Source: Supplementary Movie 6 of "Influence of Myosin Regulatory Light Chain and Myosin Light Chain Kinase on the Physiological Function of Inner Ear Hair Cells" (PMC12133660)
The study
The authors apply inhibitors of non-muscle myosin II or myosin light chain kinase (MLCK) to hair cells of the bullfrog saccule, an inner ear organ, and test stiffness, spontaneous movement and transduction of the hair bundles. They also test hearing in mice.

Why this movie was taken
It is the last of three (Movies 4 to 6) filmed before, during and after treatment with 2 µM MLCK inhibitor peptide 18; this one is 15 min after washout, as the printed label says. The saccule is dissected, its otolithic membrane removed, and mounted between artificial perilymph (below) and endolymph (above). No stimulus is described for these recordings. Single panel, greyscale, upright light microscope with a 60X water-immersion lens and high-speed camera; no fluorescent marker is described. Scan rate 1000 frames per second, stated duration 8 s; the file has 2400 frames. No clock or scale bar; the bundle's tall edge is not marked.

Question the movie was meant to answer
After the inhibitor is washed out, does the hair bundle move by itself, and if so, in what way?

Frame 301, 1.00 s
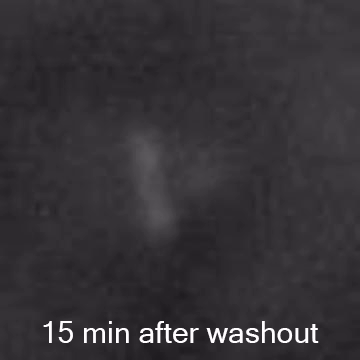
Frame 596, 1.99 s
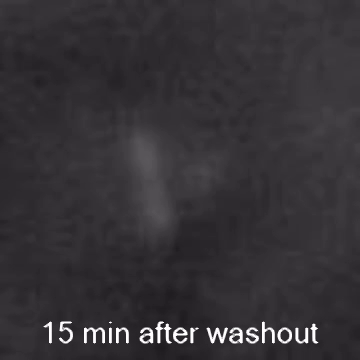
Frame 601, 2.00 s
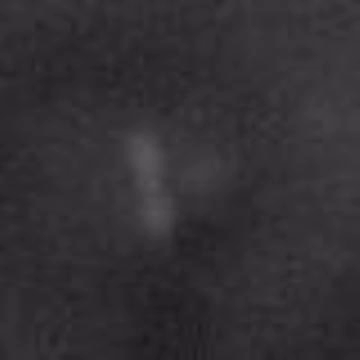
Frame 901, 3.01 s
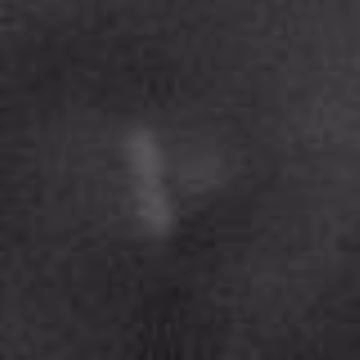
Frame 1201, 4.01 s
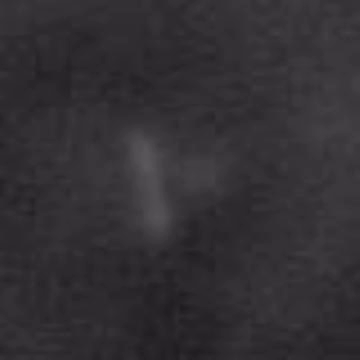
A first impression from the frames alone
The rhythm is not uniformly irregular: it switches from near clock-like to irregular near 4 s. Take the swing times in the notes in order. The first 12 intervals all lie at about 0.29-0.34 s (mean about 0.31 s, coefficient of variation about 6%). The next 15 lie at about 0.15-0.46 s (mean about 0.26 s, coefficient of variation about 33%). Swing size and centre stay the same. This corrects my summary: the whole-recording scatter of about a quarter mixes two regimes, and the first half is at least as regular as Movie 4 (about a tenth). Regularity had therefore already returned at 15 min after washout and was then lost within the recording, so incomplete recovery is a weaker explanation. A bundle near a stability boundary, pushed across by a small change in calcium, membrane potential or tip-link tension, could do this; that cause is inferred. One weak swing at 4.04 s and the low contrast leave room for tracking error, and the contact sheets are too sparse to confirm the times.

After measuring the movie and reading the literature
Hair bundle rhythm turns ragged mid-recording
In one recording of one frog ear hair bundle recovering from a kinase blocker, the swings came almost like clockwork for four seconds and then at uneven gaps; whether this was a sudden switch or slow wandering, and what caused it, cannot be told.

Limits first: this is one change in one movie of one bundle, absent from the 3 other oscillating movies. The tests that would show a sharp switch, longer records and a measurement of calcium, voltage or tip-link tension, cannot be run here.

Frog saccular hair bundles swing by themselves once the overlying membrane is removed. Peptide 18 stopped this bundle (Movie 5); 15 min after washout it swung again. The first reader saw a near clock-like rhythm for four seconds, then a ragged one.

That description holds. Tracking gives 28 swings: 12 intervals of 0.29-0.35 s (variation 6%), then 15 of 0.15-0.47 s (33%). A scan free to split anywhere places the change at 3.69-4.04 s in 17 of 18 detection settings; the exception is the heaviest smoothing. Both halves of the bundle agree, the recording's noise added to a regular rhythm gives at most 11% variation, and the image is continuous at 4 s.

The step from "changed" to "switched" is weaker. Shuffling that keeps runs of neighbouring intervals raises p from 0.001 to between 0.003 and 0.07, so slow wandering of one noisy oscillator is possible and I prefer it. I also tested whether the ragged part contains part-way swings, a mark of two-timescale oscillation. It seemed so, but a simulation with complete swings and the same timings largely reproduced the effect through smoothing; about 2 of 7 brief lows exceed it. I therefore drop that reading, and swing size may well be constant as first claimed.

What remains about recovery: the first half is at least as regular as the same bundle before drug (6% versus 11%), and another, untreated bundle is irregular throughout (25%). Irregularity alone therefore does not show incomplete washout. Whether the drug contributed is unknown.

The source paper reports only block and recovery in the passages read. Fig. 3E,F shows uneven grouped swings before drug. By its legend Fig. S4C plots this movie's waveform, but it would not open. Of the papers opened, the nearest is PMC5820366, describing varying local period and chaos in these bundles; PMC6895040 moves bundles between regular and irregular oscillation by changing calcium or viscosity. The new part is one unprompted change within seconds. Two probable key papers on bursting bundles were not open. The result is well measured but single and of a known kind, so I score it low.

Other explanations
1) Sharp crossing of a stability boundary near 4 s (the first reader's reading): about 28%. For: free change-point scan, 17 of 18 settings. Against: one event in one movie, 0 of 3 others, weak p under long blocks. The tests it needs (longer records of this bundle; calcium, membrane voltage or tip-link tension measured) cannot be run; the cause is wholly untested. 2) Multimode (two-timescale) oscillation with part-way returns in the second half: not established. The short-interval/shallow-trough link (rho -0.73) and tripled trough scatter (0.50 px) are largely reproduced by a simulated full-return square wave with the same timings, smoothing and noise (median rho -0.59 to -0.70, trough SD 0.33-0.47 px); only about 2 of 7 brief lows (starting 4.21 and 4.70 s) lie beyond the simulated 99% limit, one (5.24 s) on it. 3) Residual or unsteady recovery from the inhibitor: about 8%; untestable from one record, and irregular swings occur before drug. 4) Tracking noise or threshold crossings: about 2%; simulation reaches only CV 0.11. 5) Two recordings joined at 4 s: about 2%; the near-midpoint position is suspicious but the image is continuous.

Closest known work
Nearest: PMC5820366 (opened): bullfrog saccular oscillation approximates a square wave with varying local period, with evidence of chaos; its model covers complex multi-mode oscillation and sporadic transitions between quiescence and oscillation. Same: uneven rise-to-rise intervals in one bundle. Differs: no regular-to-irregular change inside a free record in the passages read. PMC6895040 (opened): regular in low calcium, more irregular in higher calcium; viscosity also changes regularity. Same two kinds of rhythm, but produced by changing the solution. PMC3591416 (opened): temporary crossing from oscillation to quiescence after overstimulation. PMC4634766 (opened): innate oscillations noisy, made more regular by coupling. PMC12800259 (opened): efferent stimulation gives more irregular oscillation. PMC3313926 (opened): loading changes the oscillation profile. Not open: PMC3145268 and PMC3625716, probable main sources on multi-timescale and bursting oscillation. Left as new: one unprompted regular-to-irregular change within seconds, soon after MLCK inhibitor washout.

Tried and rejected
Part-way returns and a trough-interval link as evidence of multimode oscillation: I first took these as real, but simulation shows smoothing makes most of them. The same caution applies to the similar links in Movies 1 and 4. Short-long alternation: lag-1 r -0.66 (p 0.003) in one setting, absent in four others. Noise-made swings, splice at 4 s, drift: rejected. Same change in Movies 1, 3, 4: not found. Bulb tracking: too noisy for timing (correlation with band 0.47, background 0.24).

